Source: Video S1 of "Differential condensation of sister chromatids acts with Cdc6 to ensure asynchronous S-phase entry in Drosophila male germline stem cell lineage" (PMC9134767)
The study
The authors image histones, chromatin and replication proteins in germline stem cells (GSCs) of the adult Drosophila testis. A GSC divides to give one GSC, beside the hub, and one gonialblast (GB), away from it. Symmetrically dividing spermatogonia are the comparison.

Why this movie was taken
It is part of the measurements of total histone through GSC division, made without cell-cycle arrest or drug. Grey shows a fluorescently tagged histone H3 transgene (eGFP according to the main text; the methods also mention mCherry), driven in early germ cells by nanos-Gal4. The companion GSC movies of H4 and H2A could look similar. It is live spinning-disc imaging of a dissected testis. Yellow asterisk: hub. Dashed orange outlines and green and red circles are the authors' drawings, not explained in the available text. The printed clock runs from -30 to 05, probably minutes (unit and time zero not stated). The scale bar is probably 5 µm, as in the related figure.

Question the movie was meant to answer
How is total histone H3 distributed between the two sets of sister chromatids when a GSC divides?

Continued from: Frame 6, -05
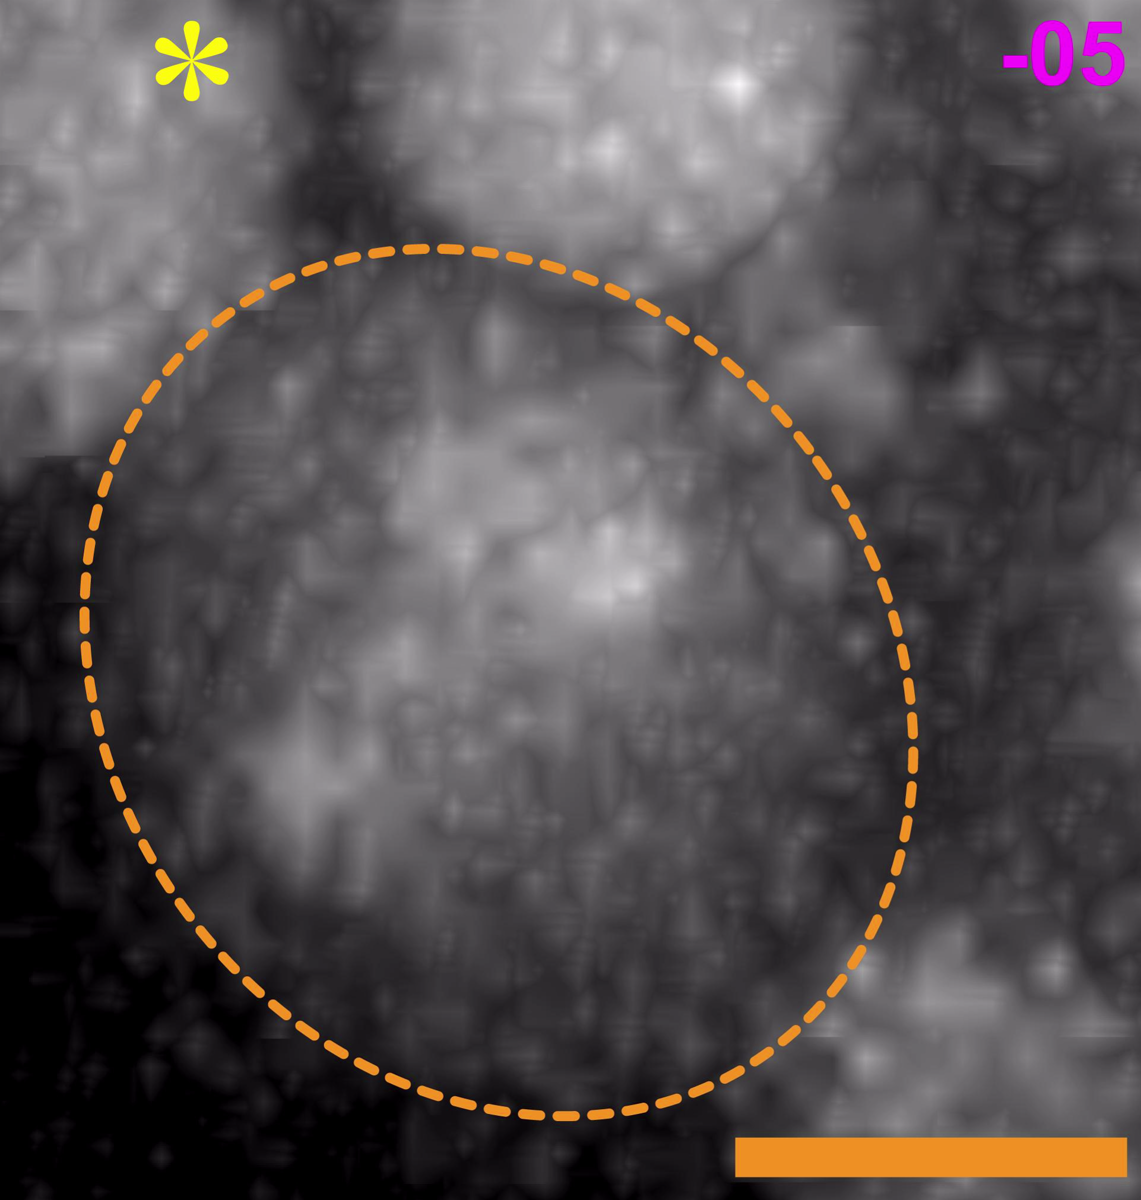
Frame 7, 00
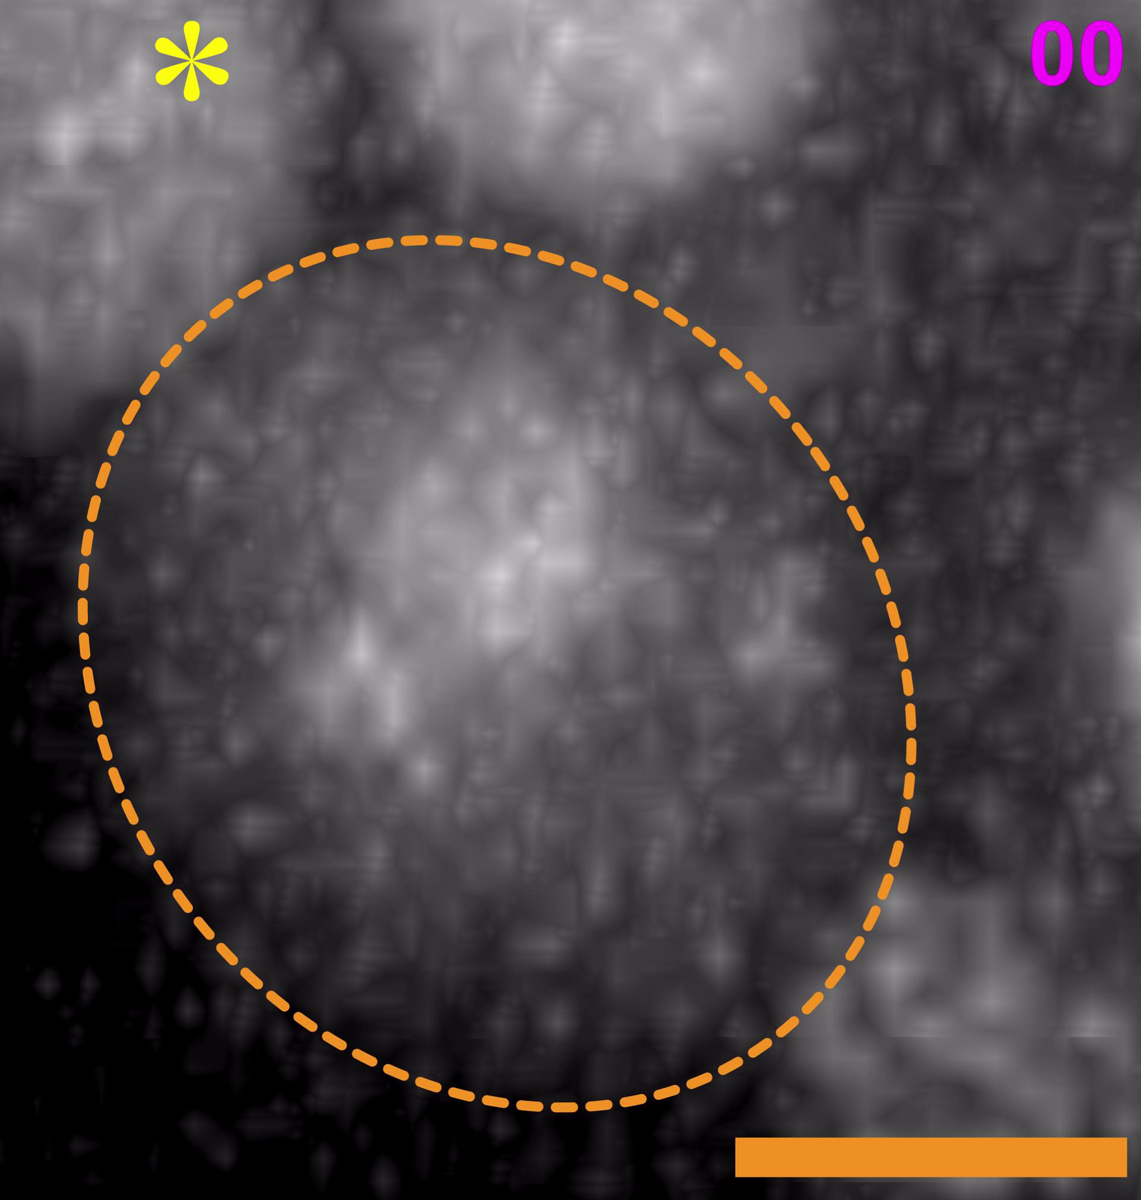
The GSC is most probably in late prometaphase or approaching metaphase, with its chromosomes gathering rather than segregating. The smaller H3 mass has moved back toward the larger one: their centres are now about 2.5 µm apart, down from roughly 4 µm at -05 (if the bar is 5 µm). Sister sets in anaphase should keep separating, so this return supports the prometaphase reading, although rotation could also shorten the apparent gap.

Together the masses form a ragged band about 5.5 µm long, lying largely across the hub axis, at about 70°, as a plate would if its spindle pointed toward the hub. Congression by kinetochore motors and microtubules could produce this, but neither is labelled. A dim patch to one side may be a chromosome not yet aligned, or only background. The band is still uneven and no brighter, so a mature plate is not established, and H3 partitioning still cannot be judged.

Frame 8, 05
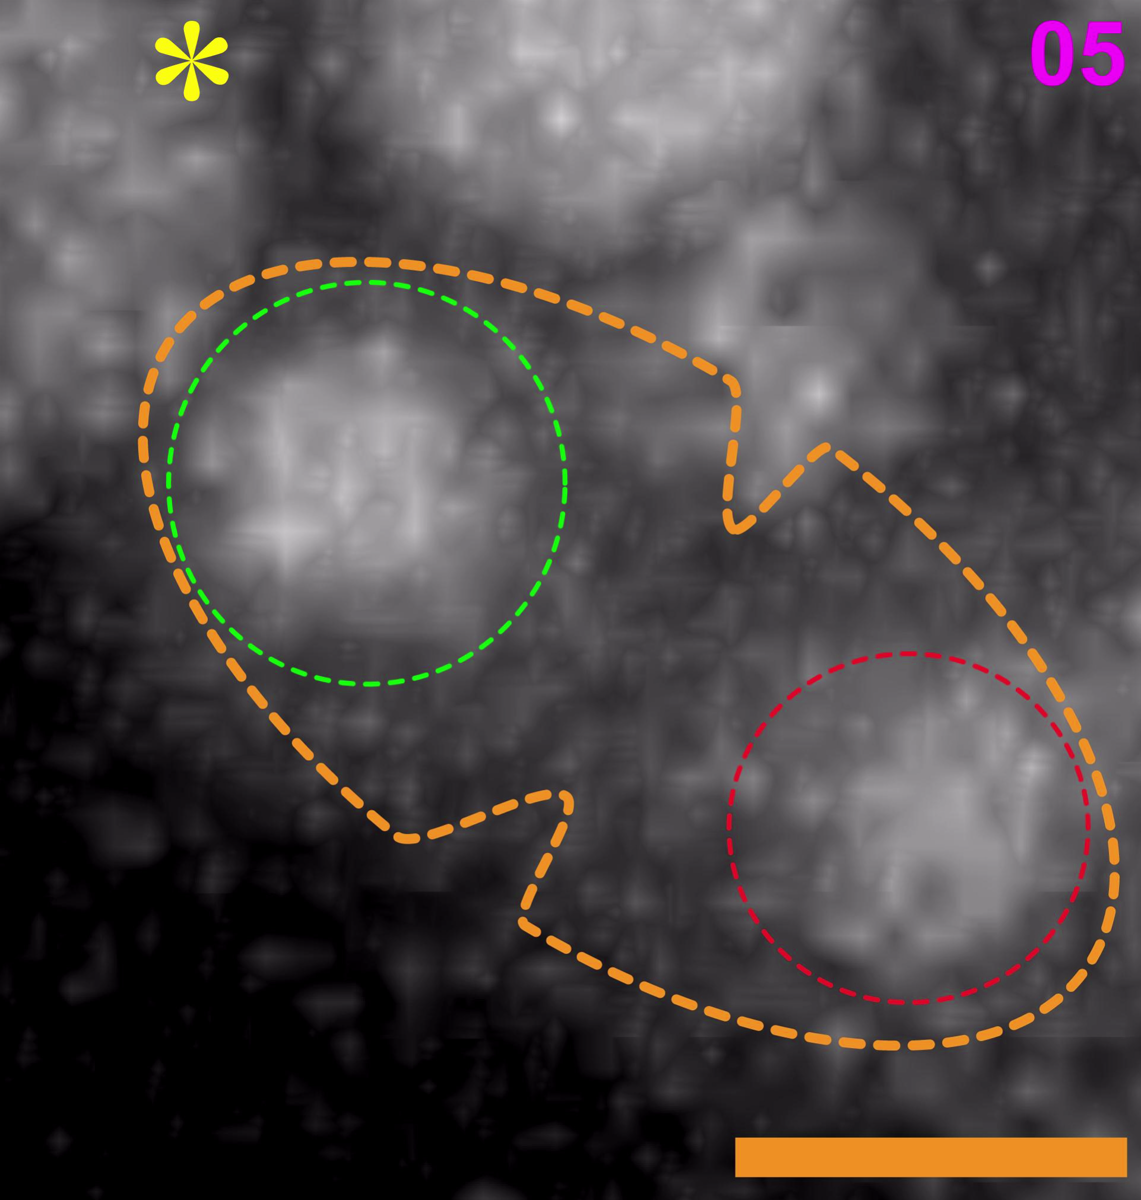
The GSC has segregated its sister chromatids and is now most probably in telophase. H3 lies in two discrete, rounded masses about 8.7 µm apart (if the bar is 5 µm), one on the hub side and the other away from it, the prospective GSC and gonialblast sets. Anaphase must therefore have fallen between frames, at an average of at least 1.7 µm/min if the clock is in minutes. The sets parted roughly perpendicular to the band at 00, so that band was probably a forming or tilted plate. Spindle elongation and kinetochore pulling would drive this; the drawn indentations suggest a cleavage furrow, but without a membrane marker cytokinesis cannot be judged.

The neighbouring tissue also changed. The nucleus that lay about 2.6 µm from the far mass's site at 00 is no longer separately visible, and another has appeared beside one indentation, so position or depth has shifted and the far mass may include a neighbour.

The hub-side mass is brighter, roughly 1.2 to 1.4 times in displayed H3 after background removal, though the two are almost equally wide (3.4 and 3.3 µm). This is the direction expected if the GSC set carries more total H3. Depth, compaction or local background could also produce it, so showing unequal inheritance needs background-corrected signal summed through both nuclei, and many divisions.

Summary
The germline stem cell condenses both sister sets on one spindle and, guided by hub contact, usually keeps one set beside the hub. At -30 its H3 filled a broad, decondensed nucleus about 9 by 6 µm (if the bar is 5 µm), most probably in G2. From -25 to -15 the H3 area fell to less than half and stayed small, most probably prophase condensation, although brightening was unsteady and depth changes contributed. From -10 to 00 the chromosomes formed an uneven band lying largely across the hub axis. This looked like prometaphase: the band widened until -05, then drew together at 00. By 05 two rounded masses lay about 8.7 µm apart, one on the hub side and one away from it, as expected in telophase. Anaphase fell between frames; in the companion movies of single-histone divisions 05 is also the first frame with two sets, so time zero is probably the last frame before segregation. One caution: another H3-positive nucleus lay about 2.6 µm from the far mass's site until 00 and is not separately visible at 05, while a different nucleus came into view. The far mass's identity therefore leans partly on the authors' outline.

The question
The movie answers this only partly. Only 05 shows discrete sets, and there the hub-side set, prospectively the stem cell's, shows about 1.2 to 1.4 times the displayed H3 of the other, depending on the background chosen. That is the direction expected if the stem cell inherits more total H3, and it overlaps the 30-40% excess this group reports from sums through depth in telophase GSCs [PMC9640340]. A single displayed image cannot establish it: measured the same way, a companion division marked as a control, probably of a spermatogonium, differs by about 1.7 between its two sets. The hub-side set could be better focused or differently affected by haze, and the far mass could include a neighbouring nucleus. The unequal masses at -10 and -05 lay crosswise and came together again, so they are not evidence. Deciding needs background-corrected sums through depth, many stem cells and symmetrically dividing spermatogonia. Whether old and new H3 segregate unequally is itself disputed [PMC12993950, PMC12993947].

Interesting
1. Chromatin may compact unevenly before the sister sets part. From -10 to 00 one clump held over twice the displayed H3 of the rest. In these stem cells old-H3-rich regions are reported to condense more in prophase and prometaphase [PMC10174566], so the bright clump could be such a region, or simply where more chromosomes lay. Confidence is low. Old and new H3 tagged separately, with a DNA label, would test it. At 05 the two sets were almost equally wide, so this movie gives little sign that one decondenses sooner.

2. Some H3 may be off chromatin during mitosis. Cytoplasm on the side clear of neighbours brightened from -20 to -05 compared with -30, while tissue beyond the cell did not, and much of this reversed at 00. This could be a soluble pool released as the envelope opens, perhaps enlarged by transgene expression, or out-of-focus chromatin; the haze was no brighter than the tissue outside. The envelope is reported to break down earlier on the stem cell side [PMC8564616]. Confidence is low. Photobleaching recovery with an envelope marker, and H3 tagged at its own locus, would test it.

3. The division axis may be set before segregation. The -10 to 00 bands lie about 75° from the axis joining the 05 masses. That fits other work in which a centrosome docks at the hub side in late G2 and a checkpoint delays mitosis until it does [PMC4391501]. The slow gathering within mitosis could instead reflect waiting for kinetochore attachment. Confidence is moderate for the geometry, low for the cause. Centrosome, tubulin and kinetochore markers at sub-minute intervals would test it.

